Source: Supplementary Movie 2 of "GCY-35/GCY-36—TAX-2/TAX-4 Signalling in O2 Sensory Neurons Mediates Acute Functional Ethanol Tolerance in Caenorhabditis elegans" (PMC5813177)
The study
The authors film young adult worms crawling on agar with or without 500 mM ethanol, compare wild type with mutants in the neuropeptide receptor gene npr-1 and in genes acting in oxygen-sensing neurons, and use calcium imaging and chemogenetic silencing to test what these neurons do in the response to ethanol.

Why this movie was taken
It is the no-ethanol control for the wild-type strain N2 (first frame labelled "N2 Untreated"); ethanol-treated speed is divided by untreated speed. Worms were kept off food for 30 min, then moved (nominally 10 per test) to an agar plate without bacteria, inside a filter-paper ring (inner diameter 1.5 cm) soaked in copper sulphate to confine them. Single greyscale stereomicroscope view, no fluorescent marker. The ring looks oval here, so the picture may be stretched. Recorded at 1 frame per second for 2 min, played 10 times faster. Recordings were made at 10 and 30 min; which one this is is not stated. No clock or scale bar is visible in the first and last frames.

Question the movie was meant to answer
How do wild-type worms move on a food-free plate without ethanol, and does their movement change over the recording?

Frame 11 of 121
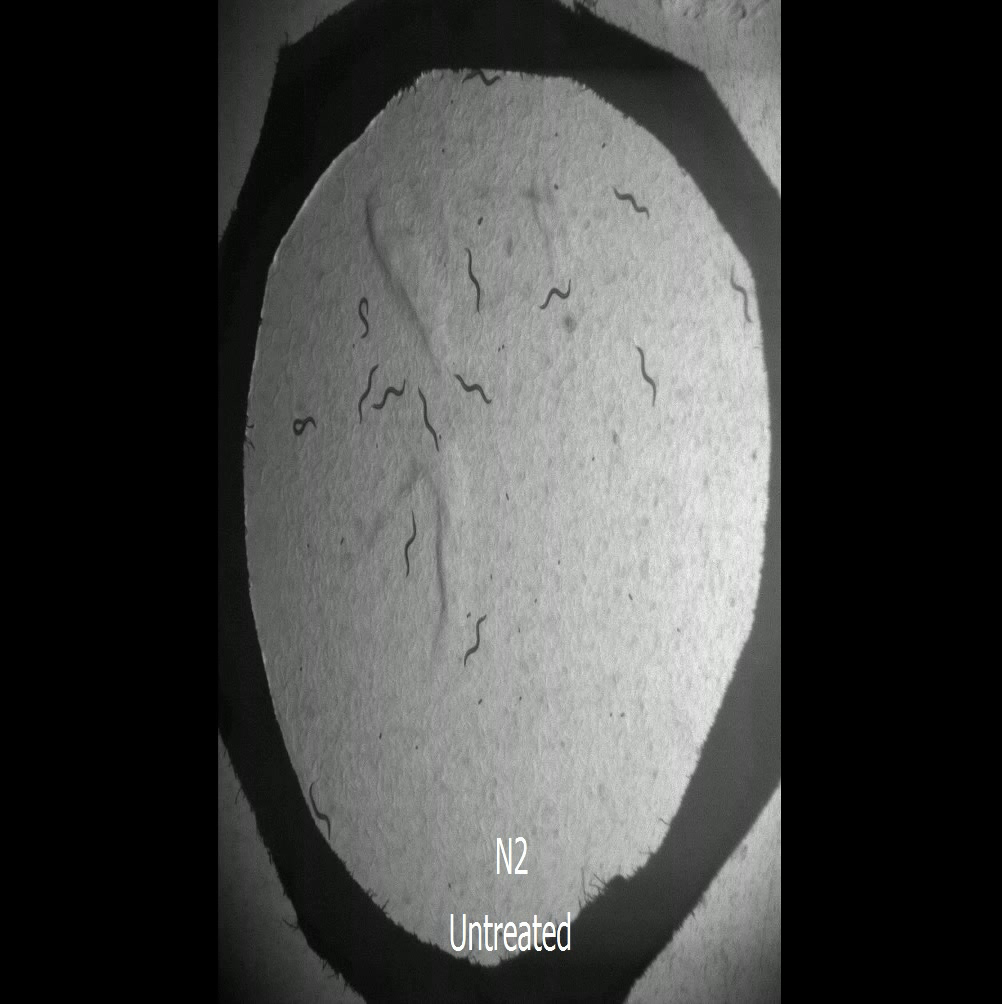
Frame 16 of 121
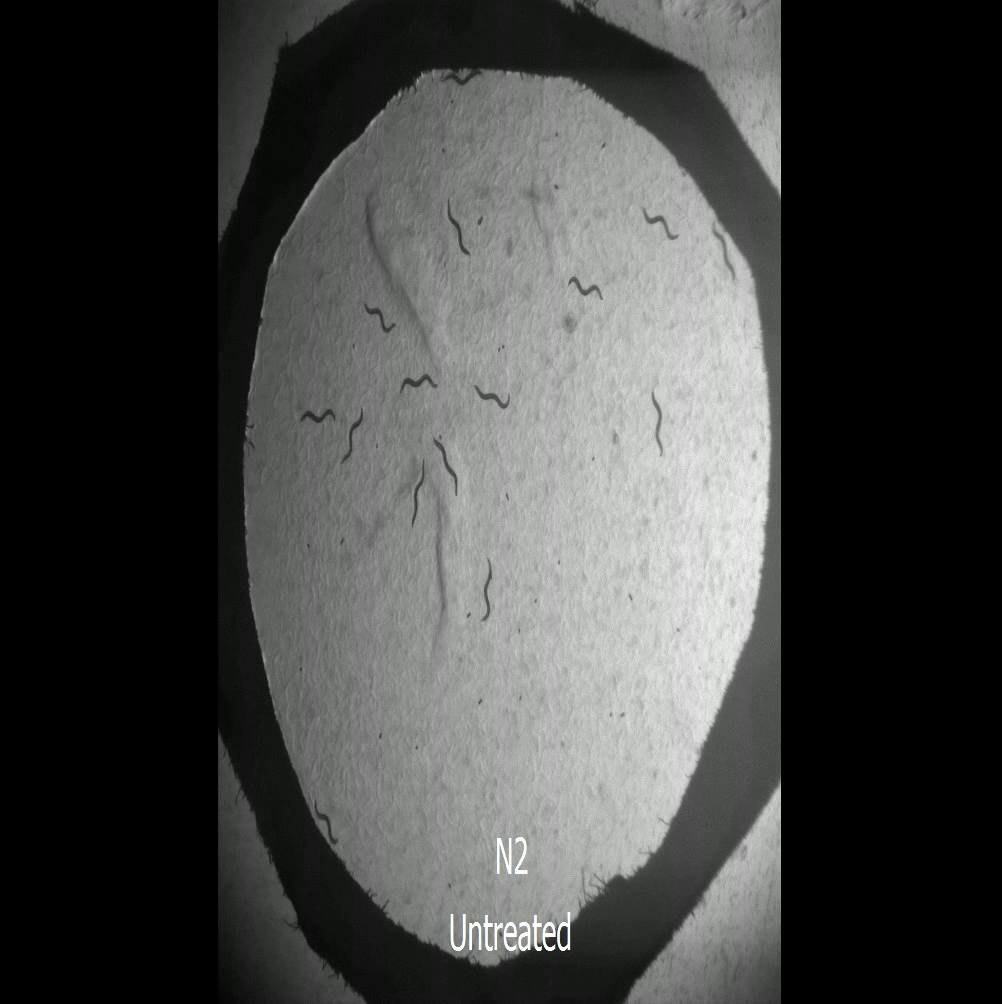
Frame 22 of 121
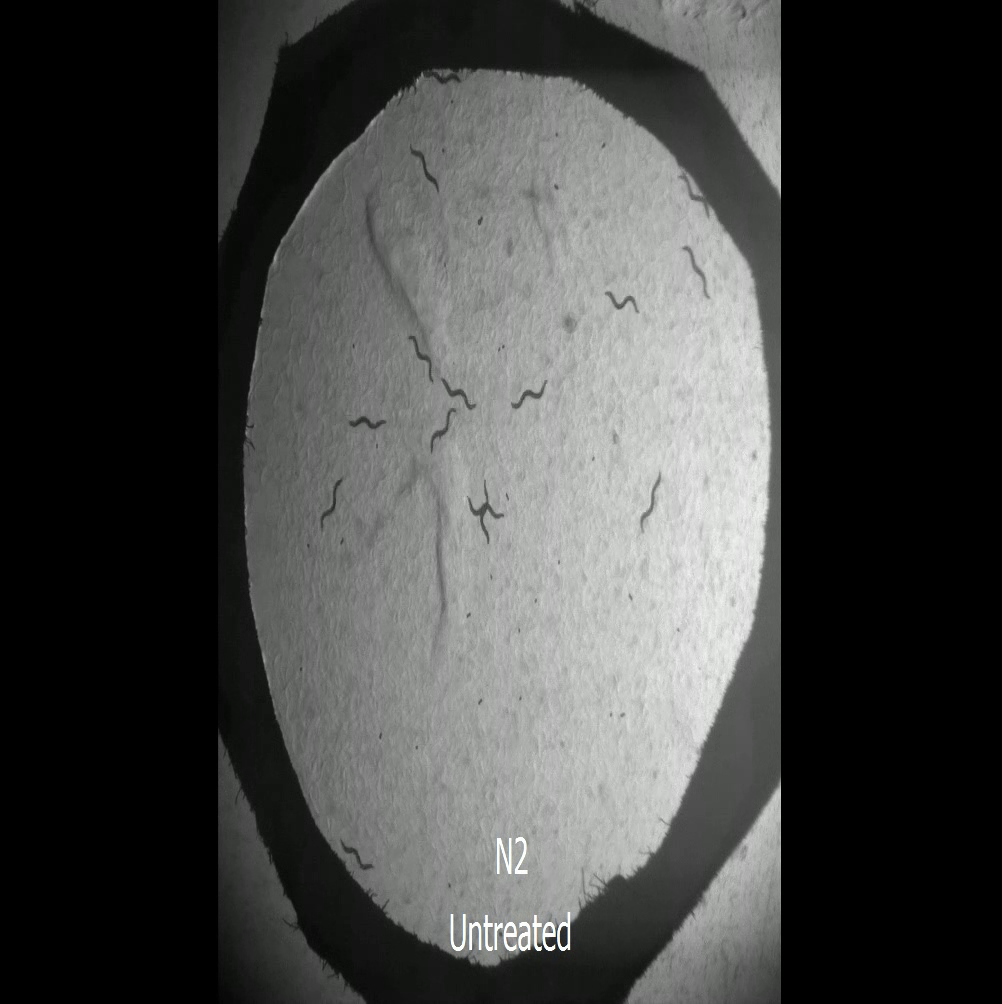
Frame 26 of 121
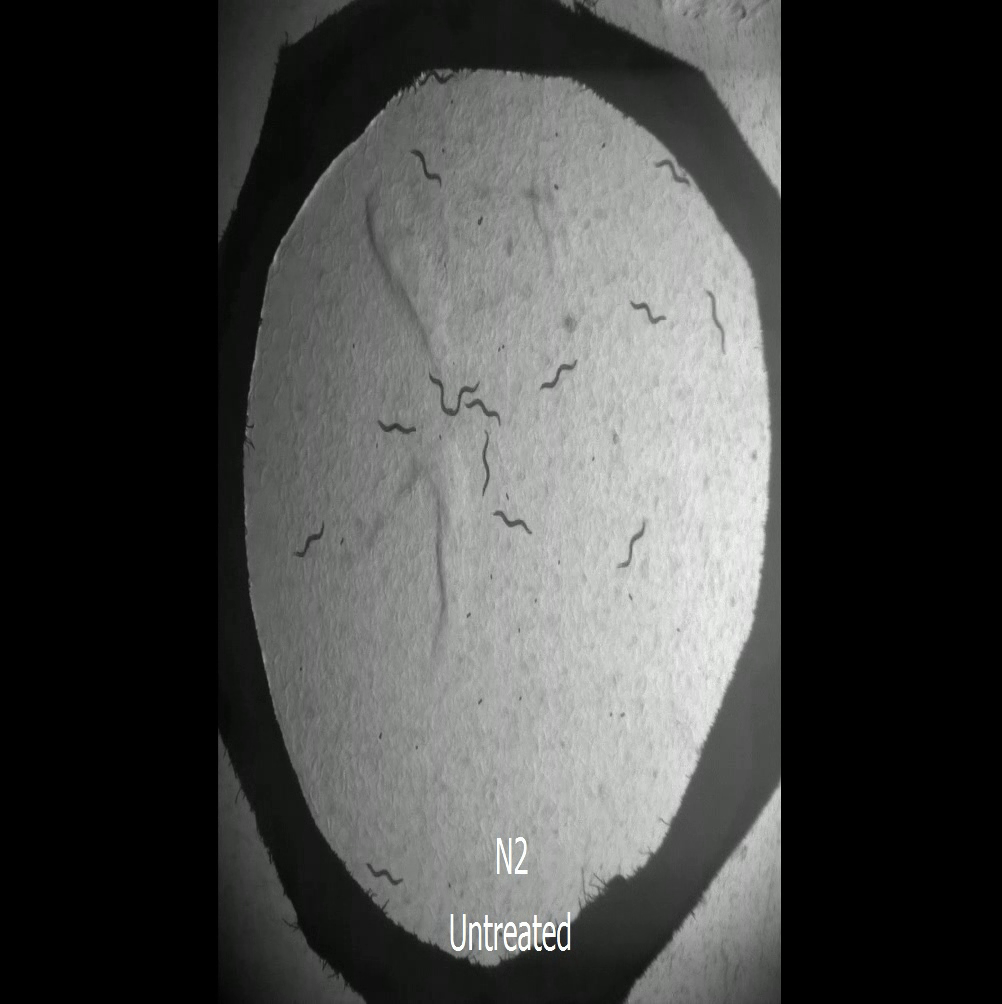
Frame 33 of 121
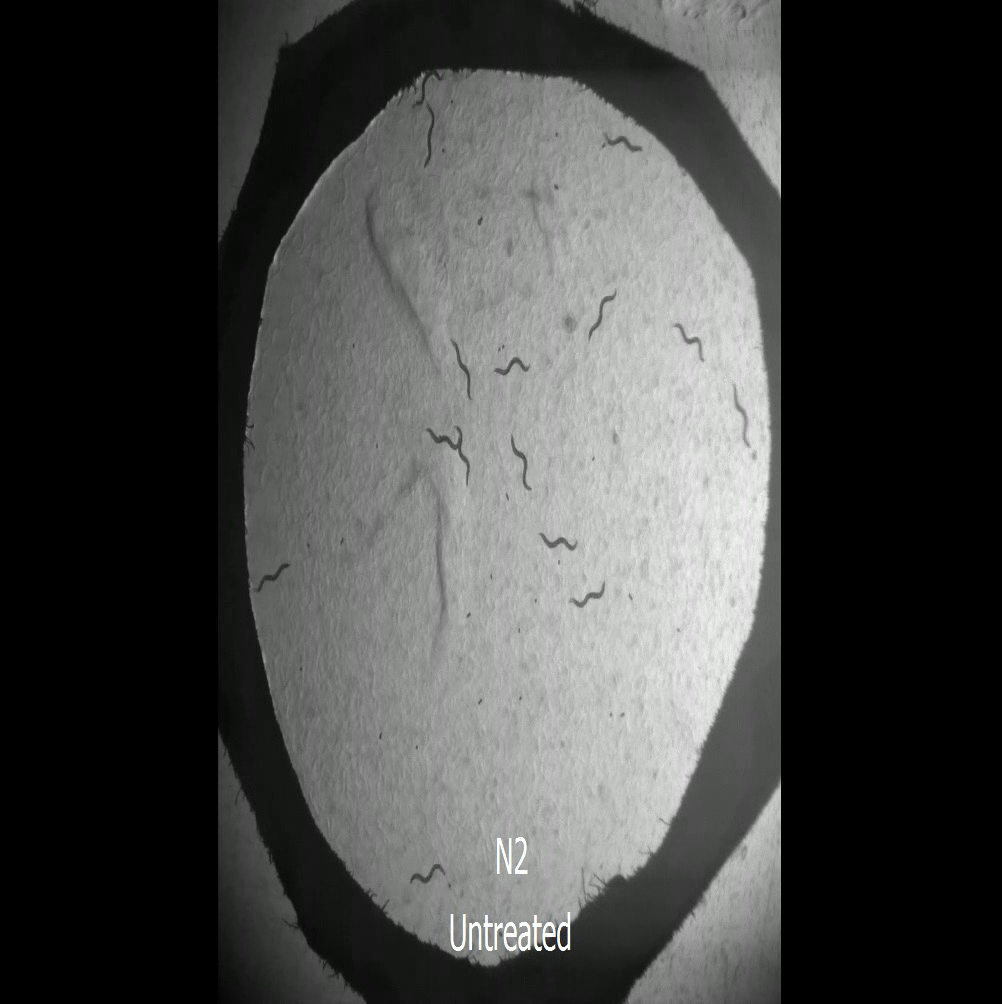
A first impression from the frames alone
Runners keep one turning direction for tens of seconds, and both handednesses are present. Seen in linked positions: one worm starts at the right rim, crosses the top, descends the middle, crosses right and climbs again, turning roughly 330–360° counterclockwise over 110 s and ending about 2 mm from its start. A second starts low on the left side and sweeps right, up, then up and left, roughly 200° counterclockwise. A third goes from upper right down the right side, left across the bottom and up the left, roughly 240° clockwise. A fourth goes down, left, up, then right, also clockwise. A fifth leaves the upper rim leftward, then goes down and right, counterclockwise. Inference: each worm may carry a fixed dorsal or ventral steering bias, and its apparent handedness may depend on which side it lies on. That would explain both directions at similar speed. The alternative is wall or copper-gradient steering, since a convex arena can make paths circulate.

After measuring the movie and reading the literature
Crawling worms keep curving one way for long
In this film 10 of 12 wild-type worms curved mostly one way (7 clockwise, 3 counterclockwise) away from the wall, but the film does not show a fixed belly-side or back-side habit, and steering by the arena explains part of it.

The decisive test of the reader's idea, which side of its body each worm turns towards, cannot be run: the vulva is not visible and coil direction was inconsistent within one worm. The substitute test, whether turning sign survives a sharp turn, came out mostly against it: 18 of 34 pairs keep their sign, and 5 of 8 in wild type. No film without copper or in a larger arena exists.

What is seen is solid. The picture is squeezed sideways and becomes round when stretched by 16/9. About 15 worms were tracked, at 199 um/s, matching the paper's untreated speed. Ten of 12 wild-type worms with enough run time away from the rim spent at least 80% of it curving one way, seven clockwise and three counterclockwise; two were even. Single runs reach +331 and -319 degrees. Sign agrees in 84% of pairs 20 s apart (interval 73-90%), and in 86% more than 2 mm from the rim. Four of the reader's five examples hold.

The other untreated movies show it more weakly: 4 of 9, 5 of 8 and 4 of 10 worms or fragments. In the rescue strain the autocorrelation is near zero at 30 s. The ethanol movie cannot be tested, since the worms barely travel.

As to cause, steering towards the arena centre accounts for 25% of curvature variance in wild type and 0.5-8% elsewhere. Large net turning alone proves nothing, because simulated memoryless walkers with a wall also turn about 200 degrees. Short memory without centre steering never reached the measured agreement; with the strongest centre steering it did so in 5% of simulations. Curvature drifting over about 40 s did so in 15-35%, without any fixed bias. But these slow models overshoot the measured autocorrelation, so none fits fully. Within-run halves correlate in wild type only beyond 2 mm from the rim. The best account is slowly drifting curvature within runs plus confinement; its motor origin is inferred. A small lasting offset per worm remains possible, because signed curvature across turns correlates weakly (r=0.33, p=0.03).

The paper's behavioural plots show speed only. The nearest work, PMC11317559, already describes fast runs with ventrally biased wide curved paths, and PMC2982830 describes curving runs with non-diffusive memory. What is left is a per-worm count in confined wild type, not a new behaviour.

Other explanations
1. Arena or copper steering alone: 20% for N2. For: pull to the centre explains 25% of interior curvature variance in N2; ids 0, 7 and 15 follow the rim; simulated memoryless walkers also turn about 200 deg in 111 s, so large net turning alone proves nothing. Against: only 8%, 3% and 0.5% in the other untreated movies; interior loops; simulated agreement 70-71% against 84% measured. The term is partly circular, because a steadily turning worm always has its loop centre on its turning side, and no copper-free film exists.
2. Bias fixed per worm on a dorsal or ventral side (first reader): 12%. For: signed curvature of consecutive runs correlates weakly (r=0.33, p=0.03, 34 pairs; r=0.46, p=0.017, 22 pairs of 20 s or more); a bias model reaches N2 sign agreement in 18-28% of repeats. Against: same sign across sharp turns in 18 of 34 pairs, chance level: N2 5 of 8, npr-1 5 of 11, npr-1 gcy-35 7 of 8, rescue 1 of 7. N2 ids 11 and 13 switch; ids 4, 8, 9, 10 keep. Body side unread: the vulva is invisible, and id8 appears to coil in opposite directions at f53 and f84. No fixed bias is needed, since 40-s memory reaches the same agreement.
3. Fixed cue in the room (gradient, tilt, air): 3%. Heading terms raise N2 R2 only from 0.25 to 0.27 (npr-1: 0.08 to 0.18; pooled 0.07 to 0.09).
4. Identity swaps or stretched picture: 2%. Track 1 has no merged frames, track 3 has 5%; geometry was corrected. Track 12 has 23% merged, so its -290 deg is less secure.

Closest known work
Nearest: PMC11317559 (Costa et al. 2024), passages opened. A Markov model of worm posture gives a fast 'narrow' run state with ventrally biased curved trajectories, several body lengths across, with a period far above the body wave; a dorsally biased slow state makes smaller loops. Same: wide, long-lasting curving during fast runs (here about 6-10 body lengths across). Differs: scored by body side; the quoted paths are simulated. Left as new here: only a per-worm count of real confined wild-type paths with both screen handednesses.
PMC2982830 (Stephens et al. 2010), opened in part: gently curving segments between sharp turns; orientation memory within them is not simple diffusion. Per-worm handedness not reported in the part read.
PMC3818405 (Peliti et al. 2013), passages opened: off-food worms hold a direction for tens of minutes without external cues; direction, not curvature.
PMC6010301 (Yeon et al. 2018), passages opened: trp-1 trp-2 mutants circle ventrally; wild type averages 1.71 deg on food. Differs: mutant; the mean does not exclude mixed-sign individual offsets.
PMC4132367, PMC12135928: openings only, curving in gradients.

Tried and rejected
Net turning as evidence: rejected (memoryless walled walkers give about 200 deg). My first reading that N2 needs a fixed bias: withdrawn, because slow memory without bias reaches the same agreement. Coil direction as a ventral marker: inconclusive. First segmentation missed the dim left side and mishandled the vanishing caption; replaced. Id11 f72-89 looks by eye like a long backward run and was dropped from across-turn pairs. Head and tail were not scored, so other backward runs may remain and lower across-turn agreement. Simulations did not include sharp turns or real wall shape.

